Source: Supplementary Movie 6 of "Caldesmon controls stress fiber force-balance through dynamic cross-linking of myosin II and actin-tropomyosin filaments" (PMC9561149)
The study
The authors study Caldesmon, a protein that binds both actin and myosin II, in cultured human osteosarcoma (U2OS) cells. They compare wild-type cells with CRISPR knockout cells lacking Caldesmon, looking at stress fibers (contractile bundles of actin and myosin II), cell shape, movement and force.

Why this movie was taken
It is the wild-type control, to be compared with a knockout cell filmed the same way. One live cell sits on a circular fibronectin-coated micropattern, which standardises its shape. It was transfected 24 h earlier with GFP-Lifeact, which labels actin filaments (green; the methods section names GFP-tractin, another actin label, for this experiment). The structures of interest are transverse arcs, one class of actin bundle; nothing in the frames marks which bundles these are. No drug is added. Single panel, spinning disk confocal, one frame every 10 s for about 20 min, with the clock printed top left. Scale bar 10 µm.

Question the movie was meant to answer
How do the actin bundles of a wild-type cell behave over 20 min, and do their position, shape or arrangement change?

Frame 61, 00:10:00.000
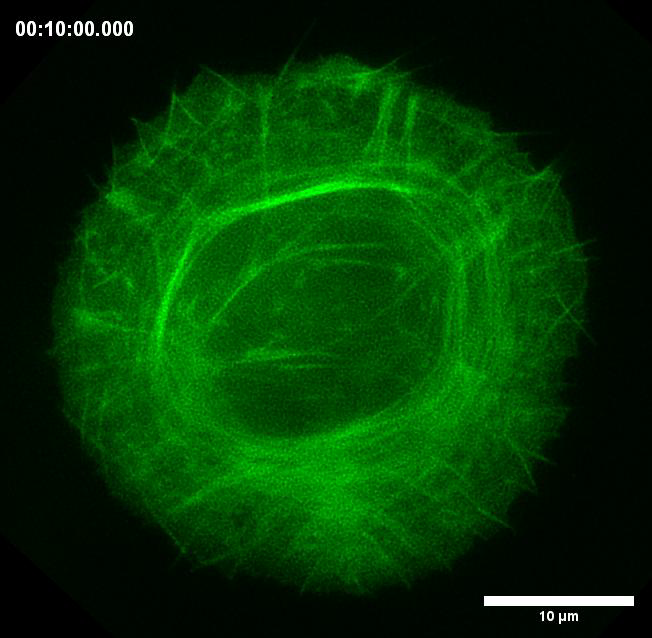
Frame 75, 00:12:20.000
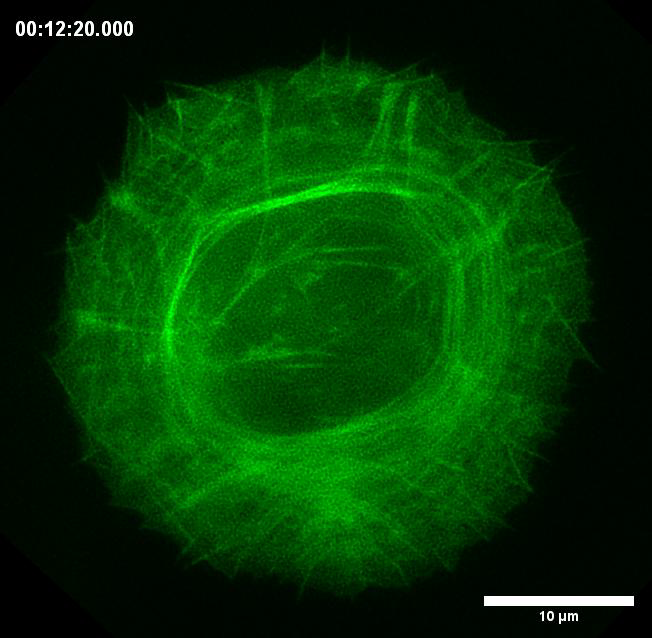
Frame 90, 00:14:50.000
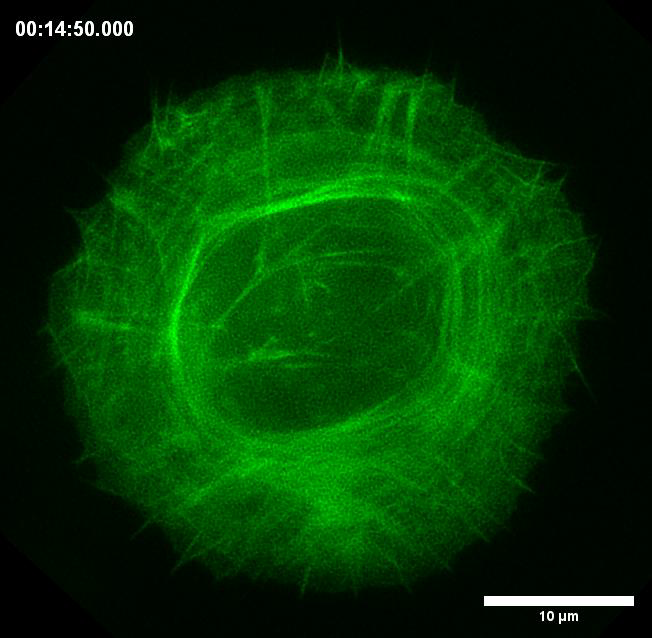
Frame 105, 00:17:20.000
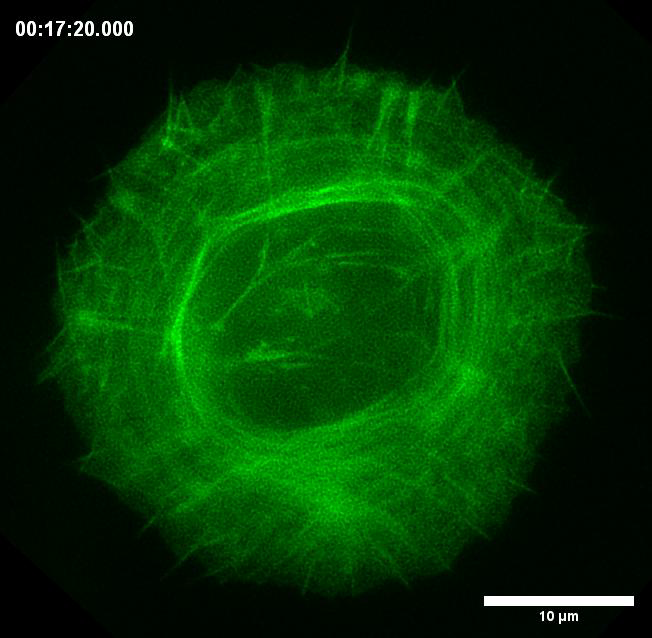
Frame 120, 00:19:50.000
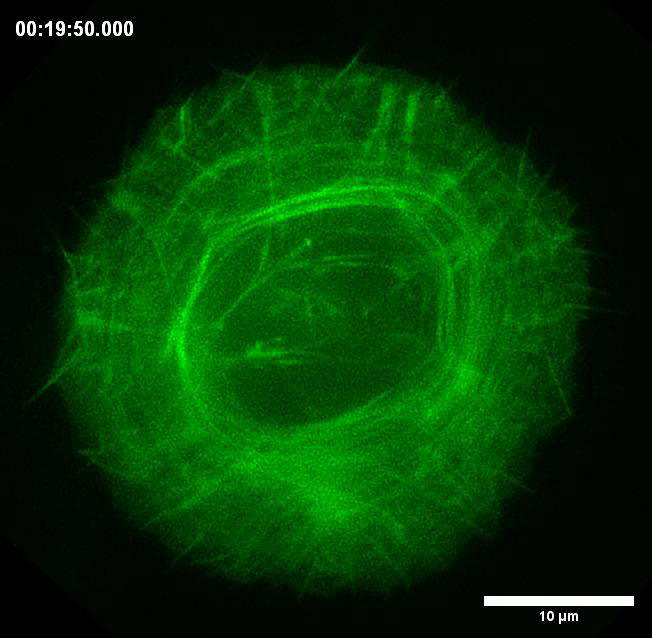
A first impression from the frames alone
Edge spikes converge on one bright node that then appears linked to the kink in the new arc. The frames show a comb of spikes at this edge from about frame 86. Their bases gather into a bright node by 99-106, which stays almost in place and later becomes a V-shaped cluster. In 113-120 a thin strand runs from this cluster to the new arc, close to where the arc kinks. In other work, filopodial actin can be reused in lamellar contractile bundles. Inference: this cell may be making a new tether, perhaps an early radial fiber, from converged filopodia or retraction fibers, and that tether may shape an arc still assembling. The notes record the kink and a strand from the rim but not where the strand comes from.

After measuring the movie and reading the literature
Drifting edge spikes gather beside an existing strand
In this one cell, finger-like actin spikes slide sideways along the edge and two of three bundle together beside a bright actin spot, but the thin strand running inward from that spot was there at least nine minutes earlier, so the spikes did not create it.

The first reader proposed that edge spikes gather into a bright node, which then sends a strand to a new arc and may kink it. This is one event in one cell. What cannot be tested comes first: with only actin labelled, neither adhesion at the node, fiber class, nor passage of spike actin into the strand can be shown.

The spikes do move. The leading one slides sideways at about 0.5 µm/min from frame 74. Just above the node there are three spike lineages; two become one by frame 114, while the third stays apart and fades. So two of three gather, not the whole comb. The node is already visible at frames 80-84, stays nearly still over frames 88-108, is brightest near 108, then dims by almost half. The late V shape is real. Drift, repeats and saturation do not explain this.

The order is where the proposal fails. Followed backwards one pixel at a time, the strand is a ridge in all 120 frames, within four pixels of the same place, and it is clear by eye from frames 32-38, some eight to nine minutes before frame 86. Its contrast dips near frame 92, so filaments could have been replaced along the line, and the earliest frames are less certain. It is no brighter after the spikes merge than it was before. At frame 80 spike, node and strand lie on one line. The strand meets the forming arc by frames 96-100, not 113.

The kink does not point to the strand. The arc turns 9-11 degrees at the junction, about twice what a circle gives over that span, but 18-22 and 12 degrees at two other places along it. The junction moves inward about as fast as its flanks.

My reading is that the strand came first (about 90%), probably as an ordinary radial fiber or filopodial shaft (about 65%), with drifting spikes gathering at its outer end and an arc joining its inner end. None of three other movies shows the full sequence. Movie 4 has the node, strand and bent arc without a comb; Movie 7 has two spikes converging beside an older bundle; Movie 5 showed neither.

The paper uses this movie for arc flow only, and Fig. 4c enlarges the other side of the cell; Supplementary Fig. 5 shows other cells. The nearest work is PMC4167701 on filopodia shaft adhesions, with filopodia fusing sideways (PMC2910478) and arcs fusing at dorsal fibers (PMC4714978). What is left is one example of known behaviours at one site. Paxillin with fascin or VASP, and photoactivated spike actin, would test transfer.

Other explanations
1. New tether built from converged spikes (first reader): about 4%. For: node brightens as spikes gather. Against: strand precedes them, and 1 of 3 spike lineages never joins.
2. Spikes reinforce an existing strand: about 10%. For: contrast rises from 14-16 (f105-110) to 20 (f118-120). Against: it was already 20-28 at f44-52 and f69-85, before the merge, and the node is dimming by then.
3. Retraction fibers rather than filopodia: about 35% as spike identity; conclusion unchanged. For: the edge recedes and re-advances around them. Against: steady sideways drift. Actin alone cannot decide.
4. Strand as a tether bending the arc: about 15%. For: turn at the junction is about twice a circle's with 20-px arms, and contact precedes the growth in turn. Against: larger turns elsewhere on the same arc, and inward motion f110-120 is 6 px at the junction against 8, 6, 5 and 6 at the flanks.
5. Drift, focus or splice artefact: under 3%.

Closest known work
Nearest opened: PMC4167701 (passages). Adhesions on filopodia shafts or bases are built into the lamella, keep the radial filopodial bundle, widen and link to circumferential fibers, while non-adherent outer parts bend or move sideways. Same layout; differs in integrin and vinculin labels, fibroblasts, and no emphasis on several spikes joining one spot.
PMC4714978 (passages): U2OS arcs join dorsal fibers in a spider-net, and fusion often starts at those joins. Same cell line and junctions; the passages read do not describe spikes merging there, and the introduction cites filopodial bundles recycled into arcs in fibroblasts and melanoma cells.
PMC2910478 (passages): lateral filopodia move along the edge, collide, fuse (citing earlier work) and link to myosin II and new arcs. Melanoma cells.
PMC3718327 (passages): review; reuse of filopodial actin, and a statement that migrating U2OS cells show no evident filopodia.
PMC2290848 (Nemethova 2008): not available, known only through the above. PMC6432717: abstract only.
Left as new: one U2OS example of spikes gathering at the outer end of a strand already present.

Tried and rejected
Two-segment kink on ridge-traced arcs: trace jumped between lines, turn -2 to 24 deg. Outer-edge fit is unreliable before f110. Sliding-turn test is noisy beyond u=30 (SD up to 31 deg) and has SD about 7 at u=-35 to -30. Polar views used for viewing only. Node and junction tracks before f80 unsafe. My earlier wording that all spikes merged, and that the kink was no more than a circle's curvature, was too simple; corrected after a check. Checks failed. Searches on kinked arcs found nothing closer.

